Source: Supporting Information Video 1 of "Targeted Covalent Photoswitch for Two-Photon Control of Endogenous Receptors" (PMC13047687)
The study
The authors make TCP2P, a light-switchable compound carrying glutamate and a reactive group meant to attach to unmodified glutamate receptors, and test it on cultured hippocampal neurons. Its azobenzene changes shape under 380 nm light and switches back under 500 nm light.

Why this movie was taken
It follows many cells at once during ordinary one-photon, whole-field illumination. Cultured hippocampal neurons, not genetically modified, were loaded with the calcium dye OGB-1AM (fluorescence rises with calcium), incubated in TCP2P and washed. Single panel, inverted fluorescence microscope, false colour (no colour key; presumably dark blue is low and red to white is high). For the related figure, images were 100 ms exposures every 2 s, and 380 nm then 500 nm light was given as 1.5 s pulses every 2 s for 3 min each. Whether this file follows exactly that schedule is not stated. No clock, light marker or scale bar is visible in the two frames seen.

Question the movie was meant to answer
Does calcium fluorescence in the cells change over the recording as the illumination wavelength is switched, and if so in which cells, when and how?

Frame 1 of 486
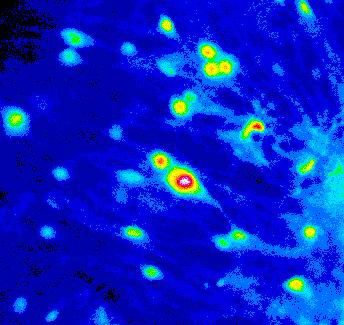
These cultured hippocampal neurons carry their own, unmodified glutamate receptors, to which TCP2P is meant to attach covalently, holding its glutamate near the binding site. One azobenzene shape, probably the one produced at 380 nm, should let that glutamate dock and open the channel; 500 nm should withdraw it. In neurons generally, cation entry through such receptors depolarises the membrane and opens voltage-gated calcium channels, and firing can recruit synaptic partners. Pumps and exchangers then restore low calcium. The experiment asks whether light alone can drive this cycle across many cells at once.

The cells are probably near baseline, though one frame cannot establish rest or which light they have received. OGB-1 already marks many compact cell bodies, including a tight group of three and a large, very bright soma that tapers into a process, as a neuron would. Other rounded cells are much dimmer, and the broad, diffuse patches are probably flat glia, overlapping neurites or out-of-focus cells. Because OGB-1 reports calcium by intensity at a single wavelength, these differences mix calcium with dye loading and cell thickness, so the brightest soma need not be the most active. Each cell's later change from its own starting level will be the informative measure.

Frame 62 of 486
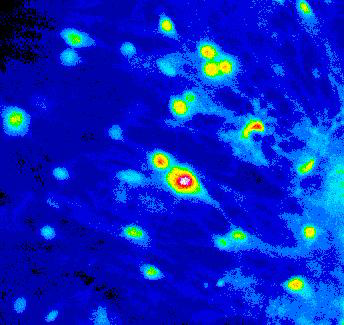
The neurons hold their calcium almost steady over this interval, with no large or abrupt rise in any soma. The trio and the large tapering neuron stay at their own starting OGB-1 levels. Slow drifts, larger than the flicker between frames, appear in a few dim cells: two rounded somata creep up by about a third of a colour step, while one that touches a larger neighbour sinks by about half a step. Drift in both directions suggests small shifts in dye, focus or resting calcium, rather than a common drive. Otherwise calcium extrusion is probably balancing leak. This supports the idea that brightness differences between cells largely reflect loading and thickness, although stable differences in resting calcium remain possible.

Washed-in TCP2P is therefore not visibly driving a progressive calcium load across the culture. The simplest guess is that 380 nm light has not yet been given and the tethered glutamate is not docking effectively. Without a light marker, however, a weak or failed response to 380 nm cannot be excluded.

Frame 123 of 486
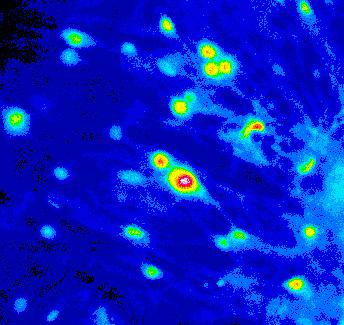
The neurons still hold their calcium steady overall, but two of them probably show brief, small calcium transients of their own. One trio member brightens for about three frames near frame 89, and a soma bordering the diffuse patches for about four frames near frame 115. Each lifts by roughly half a colour step and returns, while its neighbours stay level, so spontaneous firing or synaptic input is likelier than a lamp change. No soma shows a large lasting rise. The large soma's peak and the diffuse, probably glial or neurite, areas look marginally dimmer by the end. This is too slight to call a calcium fall, and mild bleaching, dye leak or a small change in illumination would look the same.

If each frame were one 2 s exposure, about four minutes would have passed, longer than one 3 min light period. Either the recording has a long baseline, its frames do not map onto that schedule, or 380 nm light has been given without a sustained somatic response. The first two seem likelier, but the frames cannot decide. The stable baseline does mean that a later rise of even modest size, shared across cells, should stand out.

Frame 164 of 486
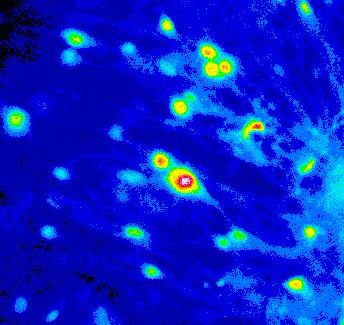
The neurons still hold their calcium at the same level. Neither the trio, the large tapering neuron nor the dim rounded cells shows an OGB-1 rise that lasts, and no cell breaks away from its neighbours. At the end the somata and faint neurites look marginally brighter, but so do areas with almost no cells. A lift shared with near-empty background, and about the size of the frame-to-frame flicker, points to illumination or stray light rather than calcium entering particular cells.

The slight dimming noted earlier has not continued, which weakens the suggestion of progressive bleaching or dye leak. The neurons are probably still balancing calcium leak with extrusion, with little effective docking of the tethered glutamate. Because OGB-1 mainly reports bulk calcium in the soma here, weak receptor currents, or calcium entry confined to dendrites, could go unseen.

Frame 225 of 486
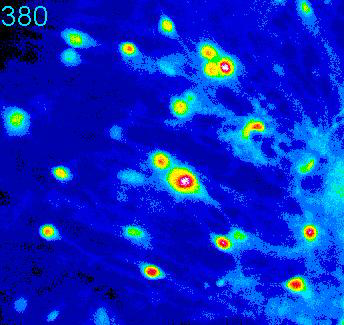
About eight neurons are now accumulating calcium under 380 nm light, consistent with photoswitched TCP2P docking its glutamate and opening receptors. The 380 label first appears at frame 187 after a steady baseline, making an earlier failed 380 nm response unlikely. OGB-1 rises first in two dim, rounded somata, about six frames after the label. Five more, including one member of the trio, begin close together around frames 197 to 202, and a soma bordering the diffuse patches starts last, near frame 218. Most take 10 to 30 frames to climb, and none has clearly recovered.

The spread of start times and the sustained climb fit gradual receptor activation, probably amplified by voltage-gated calcium entry, with each cell crossing its own threshold. The cluster of five starts also leaves room for synaptic recruitment by neurons already firing. A lamp artefact should lift all cells together, yet the other two trio members, the large tapering neuron and the diffuse areas stay near baseline. Non-responders may be glia, have fewer receptors or less bound TCP2P, or, if already bright, have dye near saturation. A direct effect of 380 nm light, without TCP2P, is not excluded here.

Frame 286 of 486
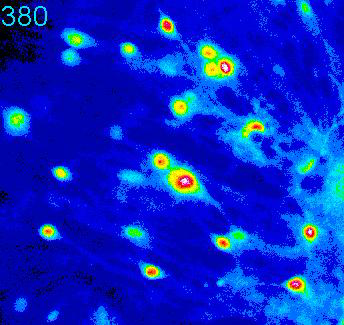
The responding neurons now differ: some reach a high-calcium plateau while others begin to clear calcium, although the label still reads 380. A ninth responder joins late: the spindle-shaped soma whose process points toward the trio starts abruptly near frame 229, about 42 frames after the label appeared. A soma within the diffuse patches finishes its climb quickly and one bordering them settles later; all three stay high. The bright trio member also holds its level, so calcium entry and extrusion are probably near balance there. A soma just below the trio gains about half a colour step, perhaps a weak response.

The small soma farther from the trio than the spindle-shaped one falls steadily, losing about a third of its gain, and two others dim by about one colour step. Because this precedes any 500 nm label, nothing here shows it to be light-driven withdrawal of the glutamate. Receptor desensitisation, calcium-channel inactivation or stronger extrusion could each explain it. Bleaching alone fits poorly, since many neighbours hold steady or rise. The large tapering neuron and the other two trio members remain near baseline, so responsiveness still looks cell-specific. Whether 500 nm light collapses the plateaus is the next test.

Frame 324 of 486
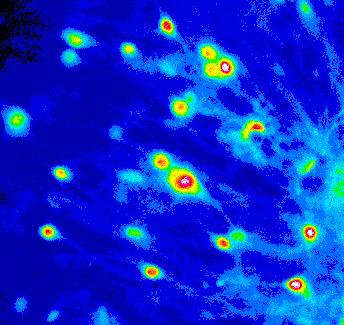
Most responding neurons hold their high-calcium plateaus to the end of the labelled 380 nm period, so calcium entry still roughly matches extrusion. The bright trio member and the two somata at the diffuse patches creep slightly higher in OGB-1, and a small isolated soma with a thin process also brightens a little before the label disappears. The spindle-shaped soma slips instead, giving back about a fifth of its peak gain, so not every plateau is stable under 380 nm. The small soma that had been falling now stays near its lower level, arguing against continued dye loss there, while the large tapering neuron and the other two trio members still change little.

By the last frame the 380 label has gone, after 137 frames, yet no plateau has collapsed. If this means the light is off, persistence would fit a bistable azobenzene keeping its glutamate docked in the dark, but slow calcium clearance would look the same this early. No 500 label has appeared, so reversal remains untested. Near-empty areas brighten at the same moment, probably a change in illumination or stray light rather than calcium.

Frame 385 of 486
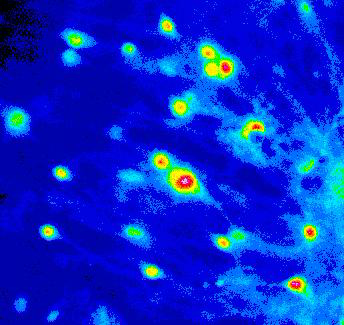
Most responding neurons are now clearing calcium, so entry no longer matches extrusion once the 380 label has gone. OGB-1 falls in the bright trio member, the two somata at the diffuse patches, the spindle-shaped soma and several small isolated somata. The fall begins within about three frames and is fastest for roughly 15 frames, followed by a slower decline or a lower plateau. Its depth differs widely: by the end the spindle-shaped soma keeps about a third of its gain, whereas one isolated dim-starting soma keeps over nine-tenths. The large tapering neuron and the other trio members change much less, so bleaching or the slight dimming of near-empty areas cannot easily explain the whole fall.

The timing suggests that fewer tethered glutamates remain docked, while pumps and exchangers remove calcium. Yet no 500 label is visible, so deliberate reversal is not shown. Unlabelled 500 nm pulses, or the blue light normally used to excite OGB-1, could switch the azobenzene back; related tethered switches return mostly to the inactive form under 473 nm light [PMC6385291]. Desensitisation is also possible, although the fall starting so soon after the label goes favours a light change. The fall weakens the earlier idea of persistent docking after 380 nm.

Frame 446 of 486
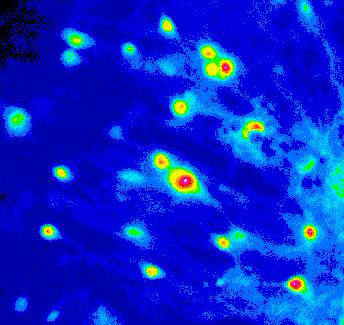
The neurons have largely finished clearing calcium and now hold a new, nearly steady level, so the slow decline noted earlier has levelled off. OGB-1 hardly changes in the trio, the spindle-shaped soma or the small isolated somata. The peaks of the large tapering neuron and of one soma beside the diffuse patches end marginally dimmer, while one dim rounded cell may brighten slightly, but these differences barely exceed the flicker.

Without the 380 label, no group of cells climbs again, which argues against ongoing spontaneous network activity or dye drift as the cause of the earlier rise. Pumps and exchangers are probably balancing calcium entry again. In responders still above their starting level, a few tethered glutamates may remain docked, or calcium handling may have reset after the long load. With no 500 label visible, the frames cannot separate light-driven reversal from desensitisation; a second 380 nm period would test whether the receptors can still respond.

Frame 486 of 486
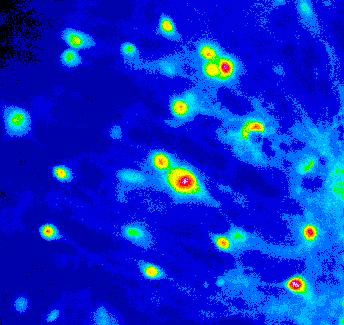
Most of the responding neurons slowly regain a little calcium to the end of the recording, with no 380 label in view. OGB-1 creeps up by about half a colour step in the soma bordering the diffuse patches and in the smaller soma of the pair below the large tapering neuron, and less in most other responders; the spindle-shaped soma stays level. The clearest change is in the dim rounded soma that touches a slightly larger neighbour: it brightens steadily, well beyond its flicker. The neighbour, the large tapering neuron and the other two trio members dim slightly, so a lamp change or bleaching cannot explain the rise. Renewed firing, recovery of desensitised receptors or calcium handling strained by the long load could each cause it; the frames cannot choose.

Over the whole movie, nine neurons gained calcium clearly and only after the 380 label appeared, at staggered times, and most lost part of that gain after the label went. The loss ranges from about four-fifths in the spindle-shaped soma to almost none in two cells. That fits partly reversible receptor opening by TCP2P. No second 380 nm period or 500 label is visible here, so repeatability and 500 nm-driven closure remain untested, and without a TCP2P-free control a direct effect of 380 nm light cannot be excluded.

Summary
TCP2P is meant to tether glutamate to the neurons' own receptors, so light can open them. Opening should depolarise the cell and admit calcium, probably amplified by voltage-gated channels; pumps and exchangers then clear it.

The file gives no clock, so times are frame numbers. Through frame 164, OGB-1 fluorescence stays nearly flat, apart from slow small drifts and two brief, small single-cell transients. The 380 label is shown from frame 187 to 323. Two dim somata rise about six frames later, five more around frames 197 to 202, one near 218 and the spindle-shaped soma near 229, making nine clear responders, including one of the trio. The large tapering neuron and many others barely change. Most responders then hold a plateau, although four give back a fifth to a third of their peak gain while 380 is still shown.

After the label goes, calcium falls in most responders, fastest in about the first 15 frames, then levels off. Recovery ranges from about four-fifths (the spindle-shaped soma) to almost none (one isolated soma and the soma bordering the diffuse patches). In the last 40 frames most responders creep up slightly, while bright non-responders dim.

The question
The movie answers it partly. Calcium fluorescence clearly changes: frames 1 and 123 show the baseline, frame 286 the rise in a subset of cells under the 380 label, and frames 385 and 486 the incomplete recovery after it. Responding somata lie beside unchanged ones, so a uniform lamp artefact cannot explain the rise.

The switch-back half is not shown clearly, because no 500 label appears. The fall begins within a few frames of the label's end, which suggests a light-dependent step, but unlabelled 500 nm light, the dye's excitation light, desensitisation or extrusion could contribute. The label lasts 137 frames, not the 90 that 3 min at 2 s per frame would give, so the stated schedule does not map simply onto this file. With one 380 nm period and no TCP2P-free control here, repeatability and dependence on TCP2P remain open. The paper's two-photon movie also shows staggered, cell-specific rises, but again with no such control in view.

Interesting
1. Touching cells respond differently: one of the trio, and the smaller soma of the pair below the large tapering neuron. They may differ in receptor number, attached TCP2P or cell type; many responders began dim, so dye saturation could also hide responses in bright cells. The difference is clear, its cause is not. Test with bath glutamate, then neuronal and glial staining.

2. Several responders show thin processes more clearly under 380 nm, such as the isolated small soma whose process runs away from it toward another responder. The gain follows a thin line rather than a halo, so calcium probably rises in the neurite too, which would mark this cell as a neuron. I am fairly sure, though some out-of-focus light may contribute. Test with confocal imaging, with and without voltage-gated calcium channel blockers.

3. Responders stay raised at frame 486 and most are creeping up again, while non-responders, such as the soma at the field's edge beyond the trio, end dimmer than at the start. Bleaching or leak may therefore hide part of the residual rise. Persistence is fairly certain and the late creep is small but shared; docked glutamate, renewed firing or impaired extrusion are guesses. Test with a ratiometric dye and a receptor antagonist added after 380 nm.

